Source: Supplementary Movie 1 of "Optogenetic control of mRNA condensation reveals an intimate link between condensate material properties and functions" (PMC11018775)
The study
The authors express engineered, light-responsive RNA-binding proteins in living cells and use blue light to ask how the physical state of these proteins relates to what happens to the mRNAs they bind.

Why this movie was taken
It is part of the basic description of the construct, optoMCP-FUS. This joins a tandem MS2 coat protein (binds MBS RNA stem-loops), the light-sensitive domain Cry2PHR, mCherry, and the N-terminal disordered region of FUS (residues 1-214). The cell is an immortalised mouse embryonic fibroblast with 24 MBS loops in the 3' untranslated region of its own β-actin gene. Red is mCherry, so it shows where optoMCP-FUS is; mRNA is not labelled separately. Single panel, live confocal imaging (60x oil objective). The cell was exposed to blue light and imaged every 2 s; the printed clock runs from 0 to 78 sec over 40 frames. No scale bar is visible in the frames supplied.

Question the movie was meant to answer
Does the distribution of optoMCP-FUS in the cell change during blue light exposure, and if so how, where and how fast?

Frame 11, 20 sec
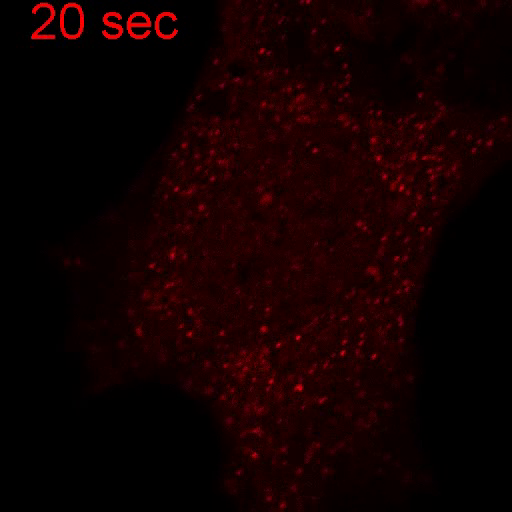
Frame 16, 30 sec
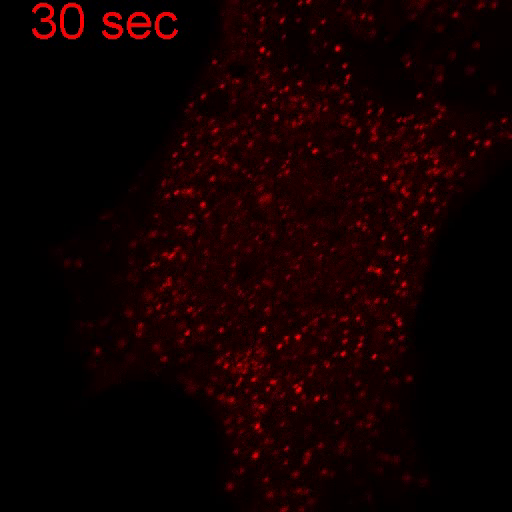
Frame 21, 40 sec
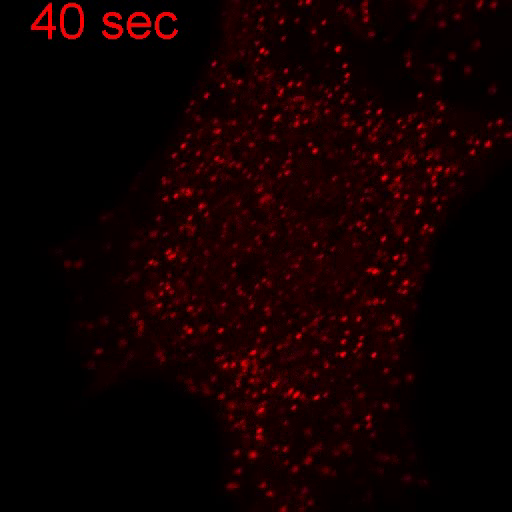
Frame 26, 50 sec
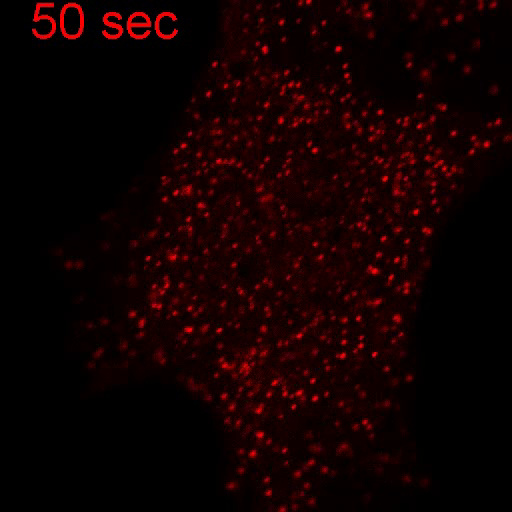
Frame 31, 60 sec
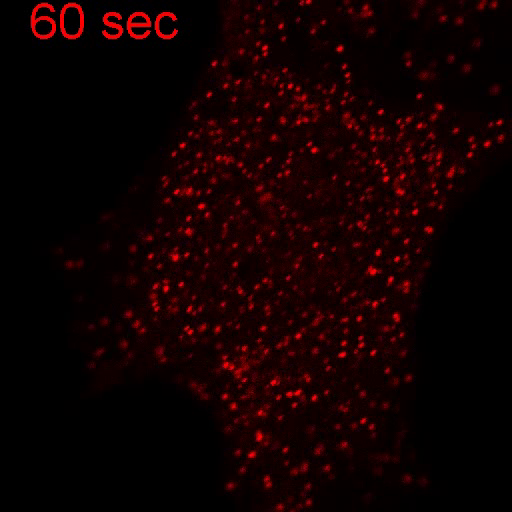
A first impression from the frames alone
A bright cluster opens into a string of beads and later packs together again without rounding. Frames: the brightest cluster in this area is a compact, irregular body at 20-34 s. At 36-44 s the same place holds a short, nearly straight row of separate puncta. By about 60 s they pack into a tight row, still elongated at 78 s. Knowledge: a low-viscosity droplet of this size should round up within seconds of contact. Inference: the beads may be held on a common scaffold, such as a filament, a membrane tubule or shared mRNAs, and slide or stretch along it. They would then be linked but not coalescing, which differs from both free droplets and a rigid gel. The notes describe the pieces but not one opening-and-closing sequence at one site. Puncta crossing at different depths is the main alternative.

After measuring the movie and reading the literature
Row of droplets later becomes one compact blob
One row of light-triggered protein droplets that seemed to stay unfused is better read as slow neighbouring droplets, at least one of which drifted in, and in the authors' follow-on movie of the same cell this one row shrinks into a compact, nearly round body over about two minutes.

Blue light makes optoMCP-FUS gather into hundreds of small condensates. The first reader singled out one group that seemed to open into a string of beads, repack and never round, and proposed a hidden scaffold. This report covers that one row in one cell.

What could not be tested comes first. There is no z-stack and no label for membranes, microtubules or mRNA, so depth and scaffold remain open. Bead identity at 46-50 s is ambiguous. A cell-wide check of whether elongated groups become compact in the dark found 5 of 19, including this row; the tracking is noisy, but rounding cannot be claimed as general.

The shapes are real: a compact irregular body at 20-34 s, two spots from about 36 s, then a row that is tight and elongated at 68-78 s. There is no drift. The story is weaker. The body already held several spots, signal at the site nearly doubled between 20 and 78 s, and one bead, first separate at 52 s, joined later from the left. Part of the reader's own refuting condition, beads arriving from elsewhere, is met.

The motion is not exceptional. Beads typically moved about 0.15 um in 20 s. Of 1064 pair-windows starting equally close, 6.7% widened by at least 5 px and 1.4% by at least 8 px in 14 s. Near neighbours move together weakly (0.17), which a loose link could also produce.

Movie 2 follows this cell, in register, after the light goes off. The row's length/width falls from 1.7 to about 1.2 by frame 8, about 140 s at the stated 20 s per frame. In frame 12 the body holds 10.7k units; 0 of 28 isolated beads followed that far exceed 4.9k, and single row beads held 5.3-7.1k. This suggests pooled material. Against it: most isolated beads (55 of 83) were lost on the way, the row's 64% retention lies within the single-bead range, and satellites persisted. Because it happened during dissolution, it does not show that the row would have rounded under light.

The paper already reports slow fusion: Fig. 1I goes from beads to a round drop over 30-480 s. Supplementary Fig. 6C contrasts lumps of optoMCP-FUS, some irregular, with unrounded chains of optoFUS. Reviewers raised rigidity and the authors answered with viscoelasticity.

Verdict: a real, ordinary event, most likely slow fusion of neighbours cut short by the end of the movie. A scaffold is not excluded but not needed.

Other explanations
1. Common scaffold (filament, ER tubule, shared mRNA): about 10%. For: straight-ish row, weak coupled motion of near neighbours. Against: an outside bead joins, pair statistics ordinary, row later compacts. Not excluded (no label).
2. Puncta at different depths overlapping in projection: about 35% as a contributor to the early compact look; about 10% for the compact late body. No z data.
3. Fission of one droplet into beads: about 7%. Signal does not fall on parting (22.8k at 34 s, 21.6k at 36 s), compatible with fission, but several spots are already resolved by 28-34 s.
4. Lasting gel-like non-rounding of this row: about 7%. Against: Movie 2. For: 14 of 19 elongated groups did not score as compact, and slow partial FRAP recovery (Fig. 1J).
5. Dissolution of all but one bead mimicking rounding: about 15%. For: dissolution is under way and retention is within the single-bead range. Against: absolute signal about twice any followed isolated bead (0 of 28) and above any single row bead.
6. Pure imaging artefact: about 2%.
Rivals overlap and do not sum to one.

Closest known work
Nearest, opened: PMC11018775 (the source; passages and figures). Same: the construct, bead clusters fusing slowly to a round drop (Fig. 1I). Different: this row is not described. Left as new: only the trace of one row from Movie 1 into Movie 2, no new principle.
PMC10541124 (opened, passages): synthetic cytoplasmic droplets; growth mainly by coalescence, limited by crowding and mobility, aided by actomyosin. Different system; no bead-row sequence in the passages read.
PMC10088059 (opened, passages): P-body and stress-granule fission at ER tubules; closest to the scaffold idea; needs an ER label.
Abstract openings only: PMC11788481 (simulated kinetic arrest of fusion), PMC8988007 (telomere condensates kept apart by tethering), PMC10191439 (non-spherical stress granules).

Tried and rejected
First pair search: 0 open-then-close events, but it was not shown to recover the target, so the zero is not used. Looser search: 10 of 257 pairs, unchecked by eye, and it splits the target's left bead at 46-54 s; a rough guide only.
Cell-wide rounding test: 5 of 19 compact, the target being one; noisy, but reported as a result against generality.
Shape measure in a check jumped to another spot in frames 23-27, 29, 33, 35 and 38; ignored. Neighbour fits in a check lost the spots after frame 10-13; replaced by aperture sums, where only 28 of 83 isolated beads reached frame 12.
Rounding 'within seconds' as an expectation: not met by this construct in Fig. 1I, which takes minutes.

